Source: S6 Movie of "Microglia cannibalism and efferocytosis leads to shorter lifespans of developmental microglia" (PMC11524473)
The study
The authors film microglia, the resident phagocytes of the brain, in living, anaesthetised zebrafish larvae mounted dorsally in agarose, and follow individual cells over time to learn how they behave and what becomes of them while the brain is being built.

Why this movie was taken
It is one of three representative long recordings of the brain under the study's standard time-lapse conditions, with no drug or injury mentioned. The larva is Tg(pu1:GAL4; UAS:GFP), 4 days post fertilization at the start. Cytosolic GFP (shown in grey) labels microglia; pu1 can also label other macrophages. The authors call GFP-negative inclusions inside GFP-positive cells "vacuoles". Spinning disk confocal, single panel, one image every 5 min for 24 h (289 frames; printed clock in hours:minutes). Circles and squares, where they appear, are the authors' marks around events they scored. No scale bar is visible in the first and last frames, and the scale is not stated.

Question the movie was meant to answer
How do individual microglia behave over 24 h of continuous imaging, does the imaging seem to disturb them, and when do any changes in single cells occur?

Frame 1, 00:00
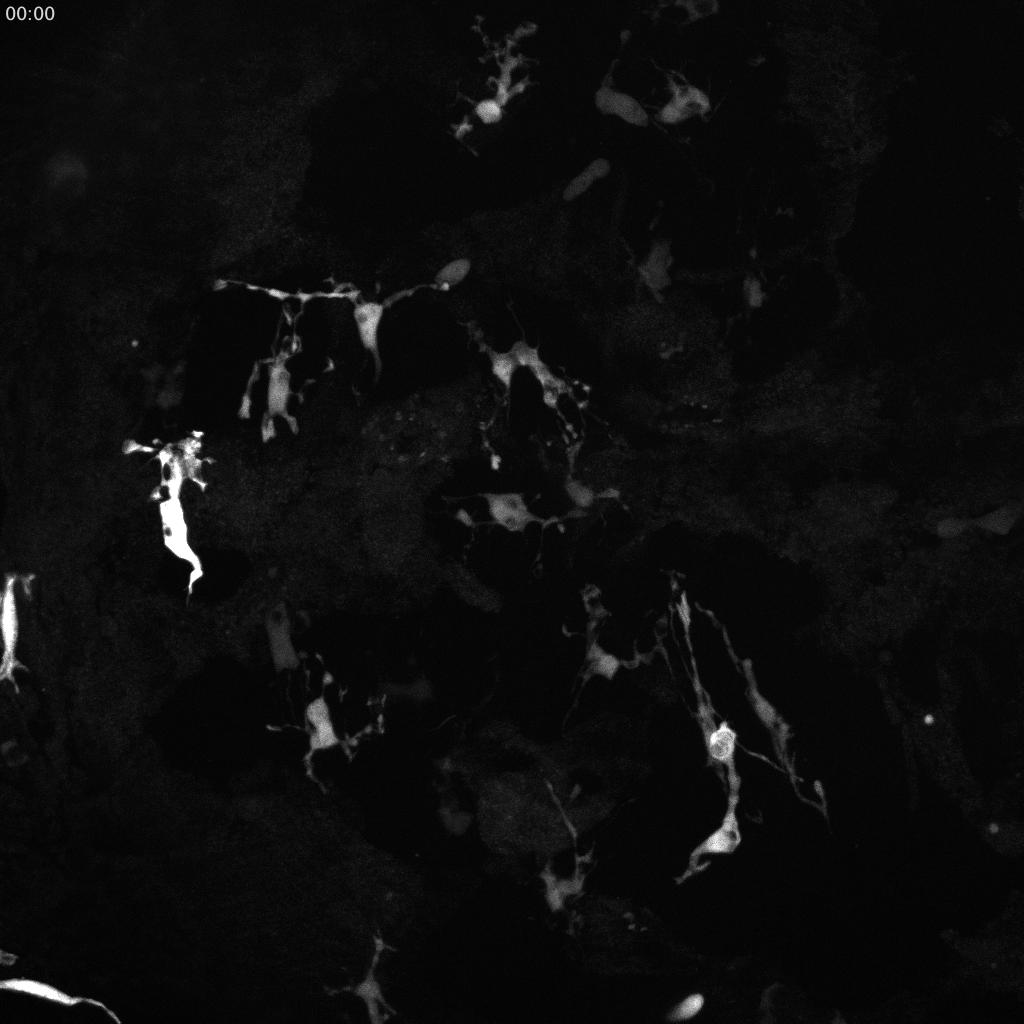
Microglia, the brain's resident phagocytes, are spread through the 4-day-old larval brain, their cytosol filled with pu1-driven GFP. In zebrafish, these cells descend from embryonic macrophages that colonise the brain in the first days of life, drawn largely by dying neurons. They probe the surrounding tissue with motile processes, engulf corpses into phagosomes and digest them in lysosomes. Engulfed material that lacks GFP excludes the cytosolic label, so the authors' "vacuoles" are probably mostly phagocytic compartments, though the label alone cannot show their contents.

At the start, the population looks active and healthy: most cells extend branched processes from a compact body, and neighbours are spaced apart with some arbors meeting. Shape varies, from bushy cells to long bipolar ones stretched through the tissue. Several carry vacuoles, notably the brightest elongated cell, and one long cell bears a rounded, ring-like swelling that may be a large phagosome. A few smooth, dim or unbranched cells could be deeper microglia or other pu1-positive macrophages, and the small isolated GFP spheres could be cell fragments.

Following each cell for 24 h asks whether it keeps surveying and digesting, moves, divides or dies, and whether imaging itself provokes rounding or widespread loss of processes. No event is marked yet.

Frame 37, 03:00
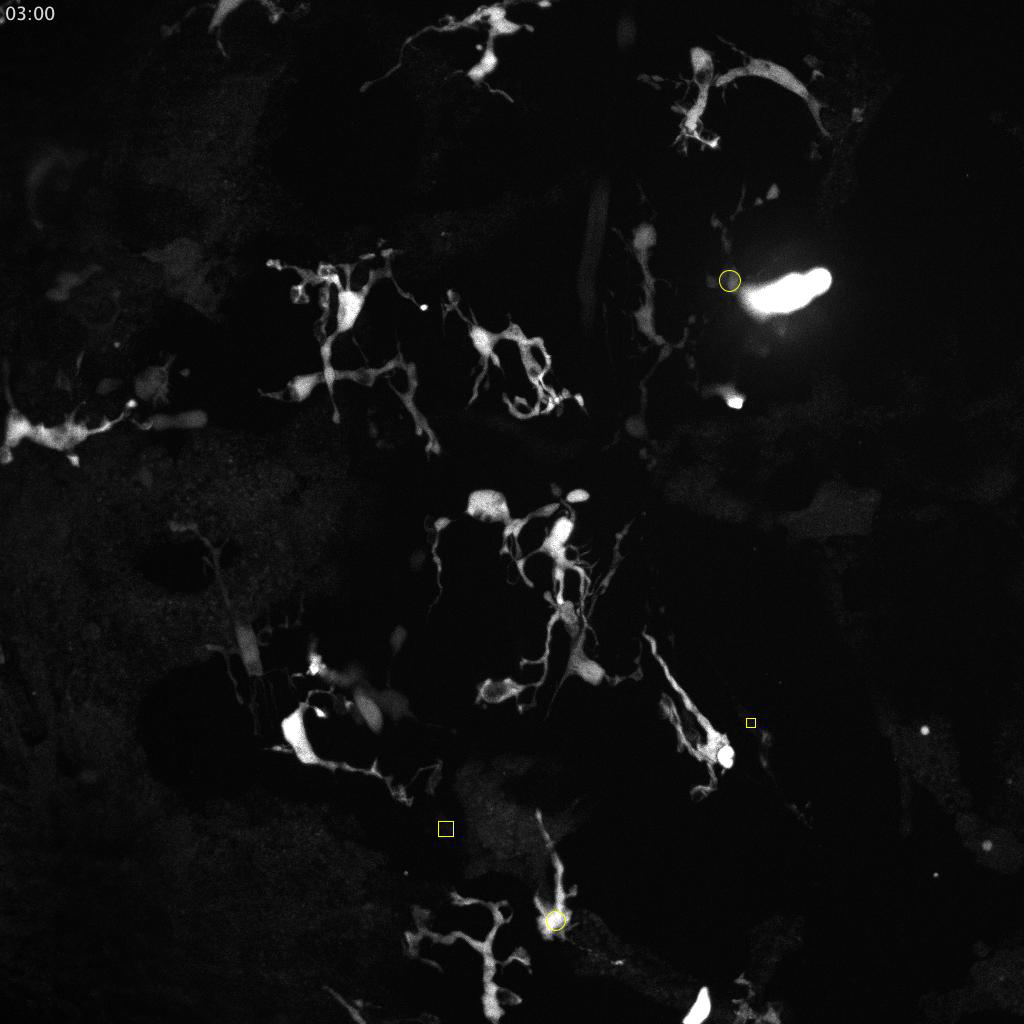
Most microglia keep surveying while three individuals lose their GFP, so the losses are local. The upper paired cells and the central group hold roughly their territories but extend, retract and rearrange their branches, with no collective rounding that would suggest widespread imaging damage.

On the right, a bright branched microglia works beside two long bipolar ones. It owns the process that ends in the ring-like swelling, and by 01:20 its branches reach both. The nearer bipolar cell then falls from bright to a faint ghost between 01:30 and 01:35, without first shrinking or moving; by 01:40 the branched cell hooks a tip onto its remains, then draws in its long branches and shifts toward the site. The second bipolar cell fades between 02:40 and 02:45, leaving faint fragments, and a dim cell near the lower midline is gone by 02:50. Circles turn into squares as the GFP falls, so they mark the authors' scored deaths. Such abrupt loss in place would fit a membrane becoming leaky; uptake is not resolved. The compact, forked cell at 03:00 is the branched survivor.

Very bright, mostly unbranched cells come and go within 30 minutes, probably migratory pu1-positive macrophages rather than resident microglia.

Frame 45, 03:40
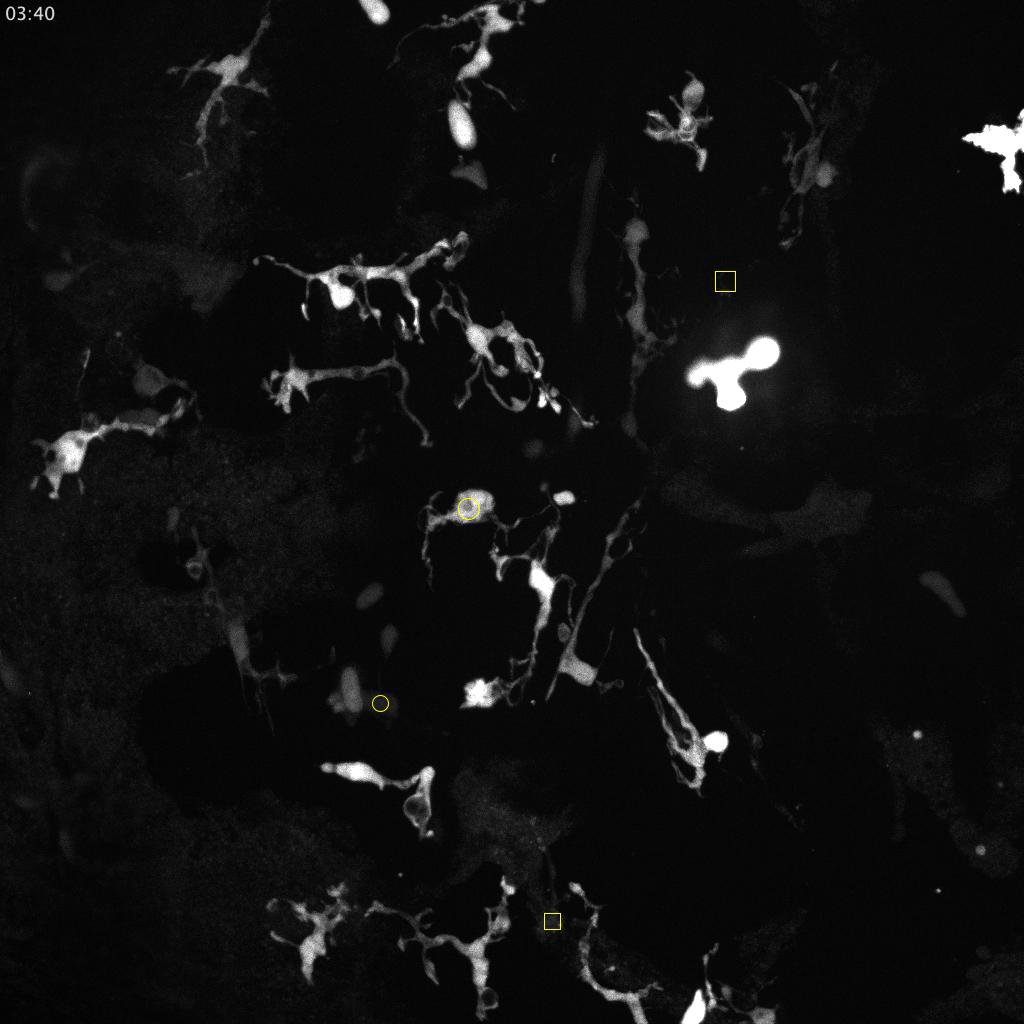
Two more microglia lose their GFP while most neighbours keep remodelling, so cell loss remains local. The circled cell at the lower brain edge keeps its bright body and long process to 03:15, has lost about half its GFP by 03:20 and is a faint ghost by 03:25. Such loss within about ten minutes, before visible breakup or engulfment, would fit membrane rupture leaking cytosolic GFP, and the outline that stays behind makes a fast drop out of focus less likely. The dim, branched circled cell fades between 03:20 and 03:25, after the very bright neighbour has shifted away, so uptake by it is not shown. A process-bearing cell appears beside the first vacated site by 03:35, too late to have caused the loss.

The bright lower-left microglia moves its body along its extended process between 03:25 and 03:35 and now carries a large vacuole. Two further cells are newly circled, a rounded, vacuolated central one and a dim one at the lower left, and both still persist at 03:40. Very bright amoeboid cells crawl and reshape within minutes; if one is the same cell throughout, it has stayed 40 minutes, longer than I suggested.

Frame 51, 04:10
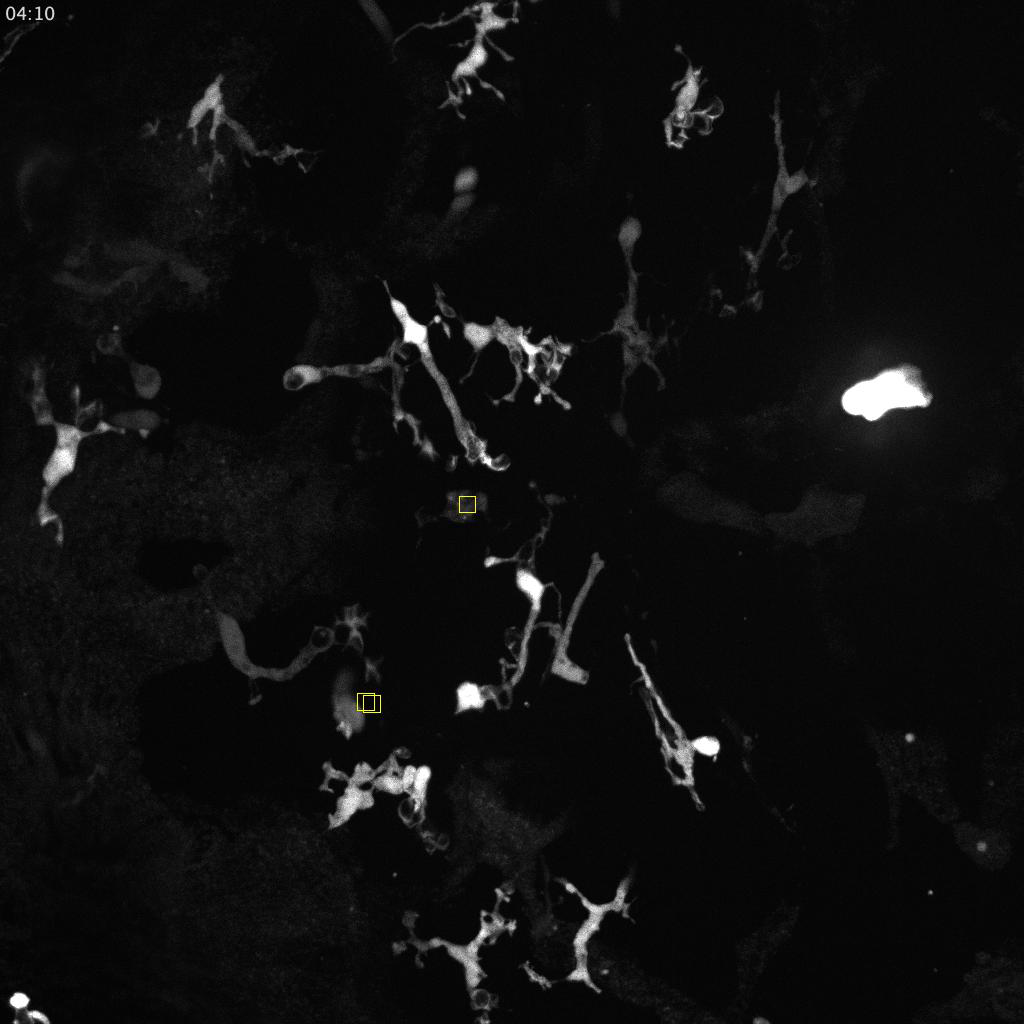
The central vacuolated microglia dies, probably by its membrane becoming leaky. It stays bright and rounded through 03:55, dims from 04:00, and by 04:10 is a faint ghost in the same place. This in-place fade makes migration or focus drift less likely, and no neighbour is seen swallowing the cell whole while it is bright. The dim circled cell at the lower left also vanishes, between 04:05 and 04:10.

Neighbours extend toward the remains. The bright microglia above the central ghost shifts its body and sends a thick process with cup-like tips almost to it by 04:10. At the lower left, a microglia with two vacuoles stretches in by 04:00, touches the dim cell's outlying bulb at 04:05 and has a forked tip beside its fading body at 04:10; because contact comes just before the loss, this could be attack on a dying cell or coincidence. Near the upper-right death site, a dim microglia extends, retracts, then arrives with forked, cupped tips by 04:05–04:10. Branches of two lower microglia converged on the lower-edge remains from 03:45. Uptake itself is not resolved at any of them.

A lower-left microglia also migrates up to meet its vacuolated neighbour, so surviving cells remain mobile. The very bright amoeboid cell crawls away, making it an unlikely scavenger here.

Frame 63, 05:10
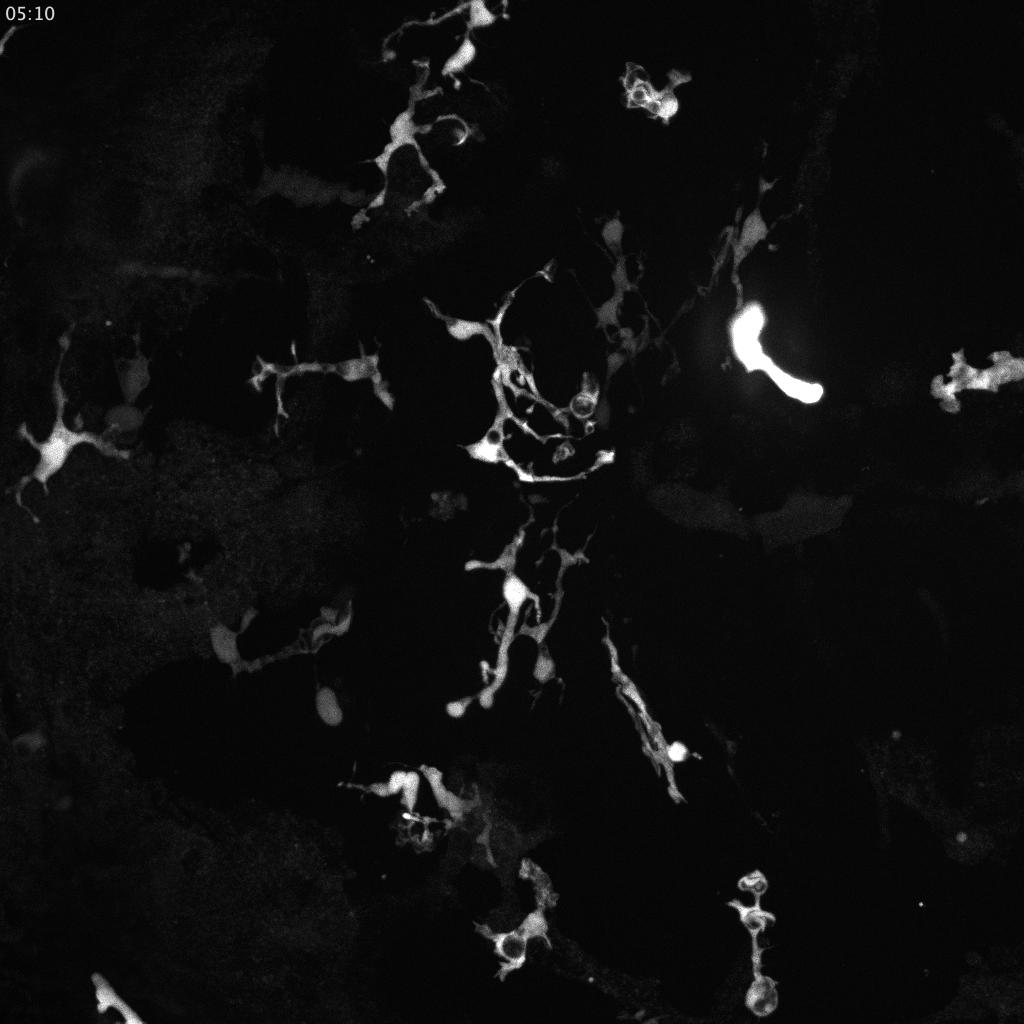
The surviving microglia move on rather than consuming the remains. The bright microglia that reached toward the central ghost draws its body down its process by 04:30, but then extends away to the side, and the faint ghost is still there at 05:10, an hour after the cell lost its GFP. Approach therefore need not mean uptake.

Process remodelling goes with cell movement: the upper-left microglia advances toward the midline, sends a long branch ahead by 05:00, then brings its body along it within ten minutes. Below the ghost, a microglia retracts its straight process by 04:30 and regrows a slender, branched one, typical of surveillance. A vacuole-laden microglia enters at the lower edge. Nearby, two cells become one clear cell with a large vacuole; merging territories, engulfment or focus change remain possible.

No new circled event appears, and there is no general loss of processes. The very bright amoeboid cell keeps reshaping locally, probably a different macrophage state.

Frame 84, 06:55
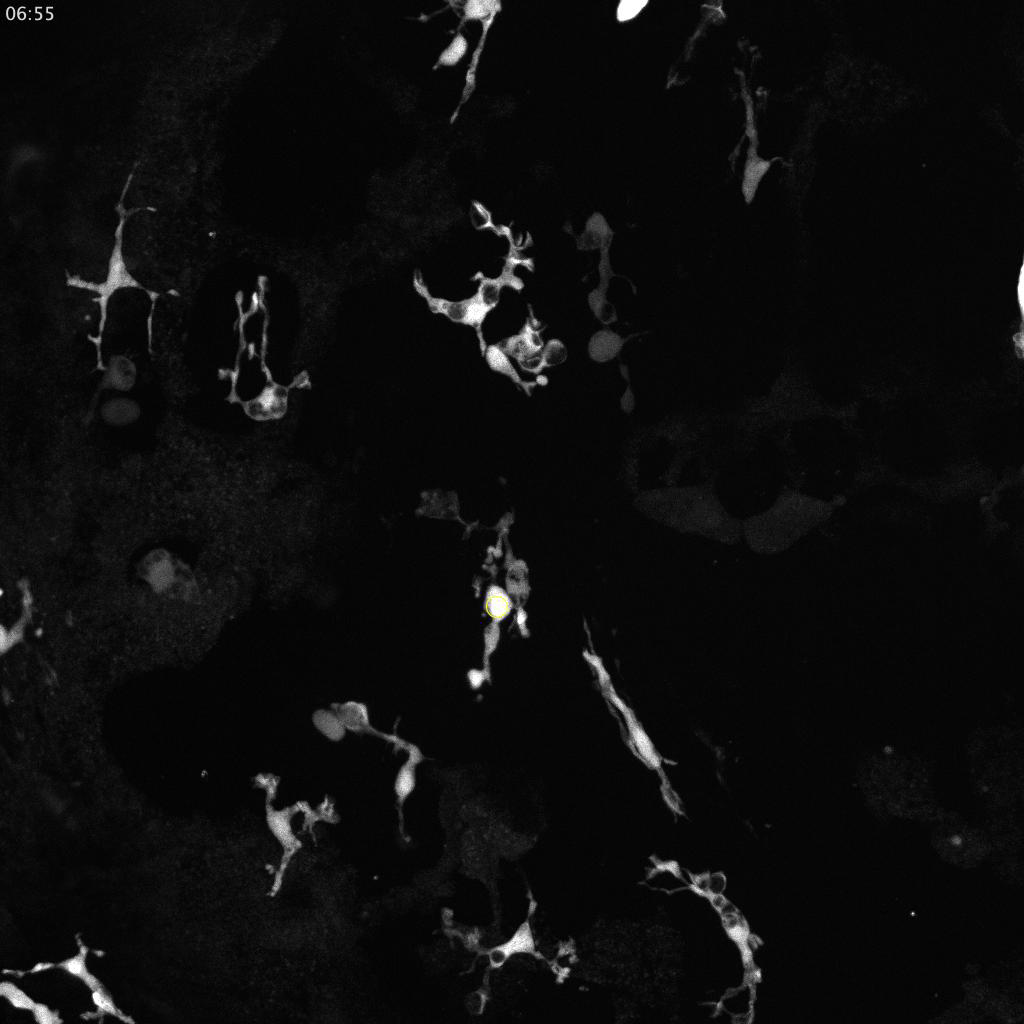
The bright microglia below the old ghost starts to die, and this death looks different from the earlier rapid fades. It keeps a branched shape with firm processes past 06:20. It is circled from 06:25, and by 06:55 its soma is condensed and very bright while its processes have broken into beads. Shrinkage and fragmentation with GFP retained could suggest apoptosis, though no death marker is present.

The dim neighbouring microglia, carrying a large vacuole, has been pressed against this cell since about 05:30, well before it changed, but it works on the older corpse instead. Its thin process reaches the central ghost at about 06:25, and by 06:35–06:45 a bright rim spreads around the ghost's outline like a phagocytic cup. At 06:55 the process is still joined to the ghost. This is the best candidate so far for one microglia taking up another's remains, more than two hours after they faded; closure of the cup is not resolved.

Elsewhere microglia remain mobile. The upper central pair looks like one cell at 05:45, then separates into two bodies by 06:40; with no mitotic rounding seen, temporary overlap is likelier than division.

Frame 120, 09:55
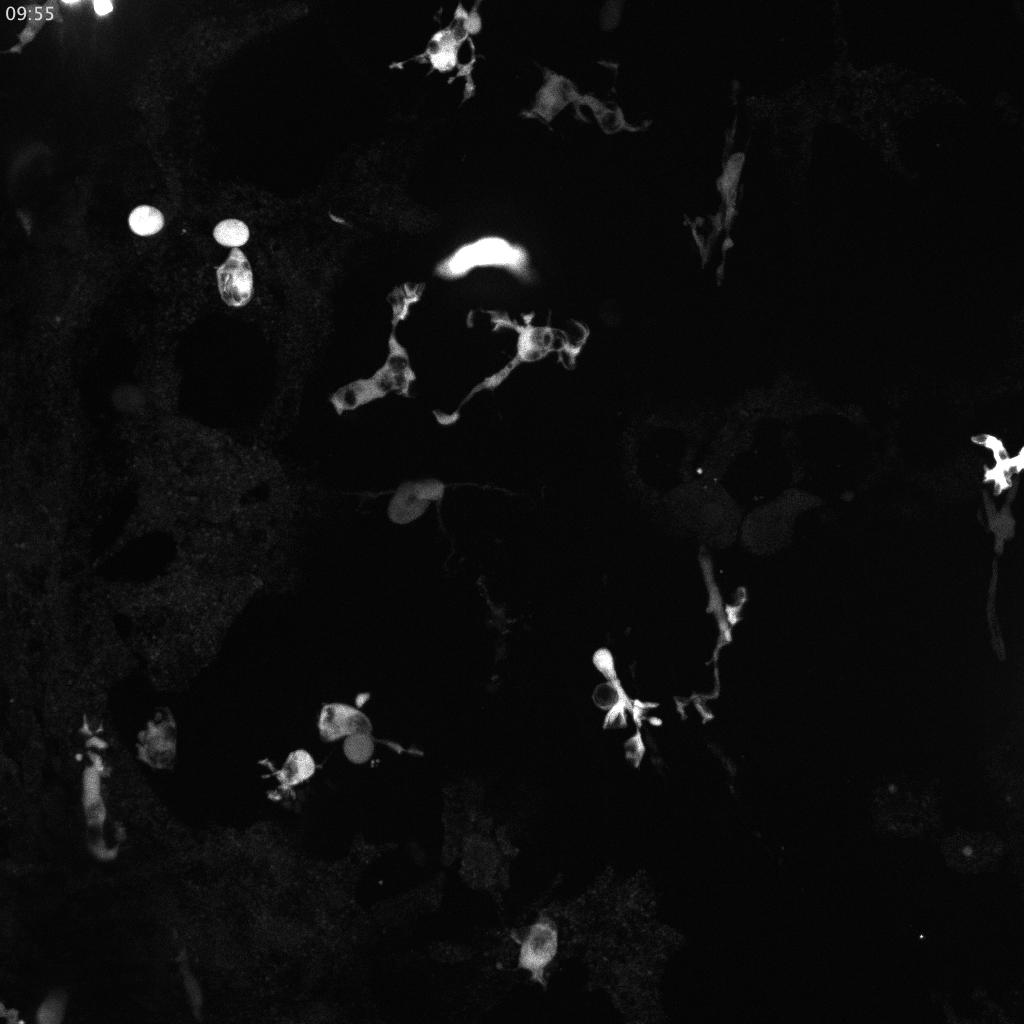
The beaded microglia completes its death by losing its GFP rather than being swallowed whole. Still condensed and bright at 07:05, it drops to a ghost by 07:15, leaving a faint strand still traceable at 09:55. That final loss is as abrupt as the earlier fades, which weakens my apoptosis reading; membrane rupture, primary or after apoptosis, is plausible. The dim vacuolated neighbour leaves it before the collapse and by 07:20 has drawn its body onto the old central ghost, which its rim had enclosed. This fits uptake of that corpse, and the dim, process-bearing body that stays there is probably this live cell.

A second, dim cell near the midline dies by swelling. It loses its processes by about 07:00 and becomes a smooth sphere, which widens about 1.4-fold between 07:15 and 07:45 while its GFP falls to about a third, as expected if the same GFP were diluted by incoming water. It then fades slowly, shrinking to a trace by 08:45. An adjacent vacuolated microglia presses its tips against it around 07:30 and again from 08:10, but uptake is not shown.

Survivors switch shape: the upper-left microglia becomes packed with vacuoles by 08:55, then abuts a stationary, very bright oval cell by 09:55. The rod-like microglia branches by 09:00 and holds a large vacuole by 09:15, suggesting phagocytosis. Compaction alone does not mean death.

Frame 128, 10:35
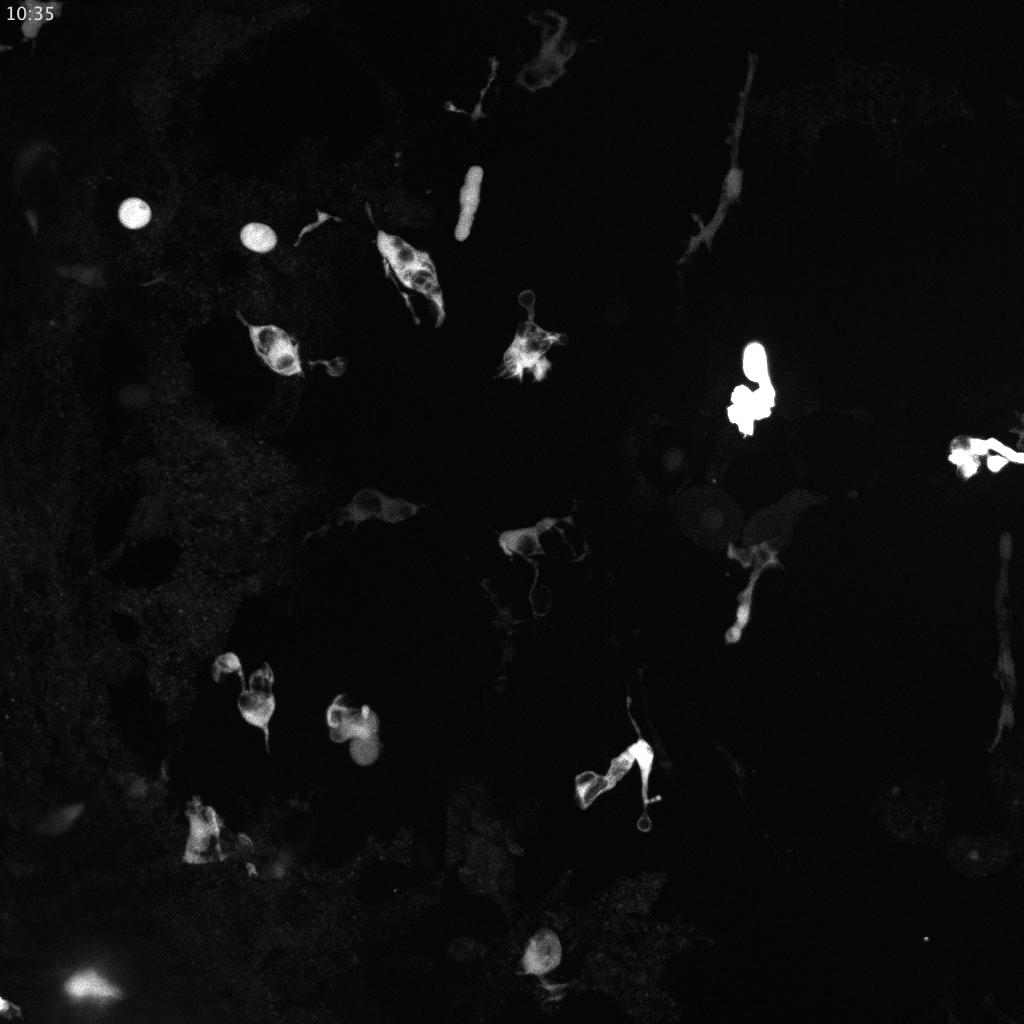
Surviving microglia are moving and probably taking up material through process tips, and no new death is marked or evident. The upper central microglia withdraws its branches but by 10:20 extends a stalk with a vacuole-bearing tip, a ring-like end that persists to 10:35; similar ring tips appear on other microglia. In zebrafish, microglia can engulf neuronal corpses at branch tips and draw the phagosomes to the soma, but neither capture nor delivery is resolved here.

Compaction proves reversible: the vacuole-packed upper-left microglia leaves its very bright oval neighbour by 10:20, elongates, and regrows a bulb-tipped process.

At the old central ghost, two dim bodies separate by 10:20, and both carry processes by 10:35. One holds clearly more GFP than the other, whereas daughters should share their cytosol about equally, so overlap of two cells is likelier than division. The brighter one now extends a ring-tipped process beside the later-dead cell's faint strand, which is still uncleared more than three hours after that death.

The very bright amoeboid cells cover much greater distances, supporting a distinct macrophage state.

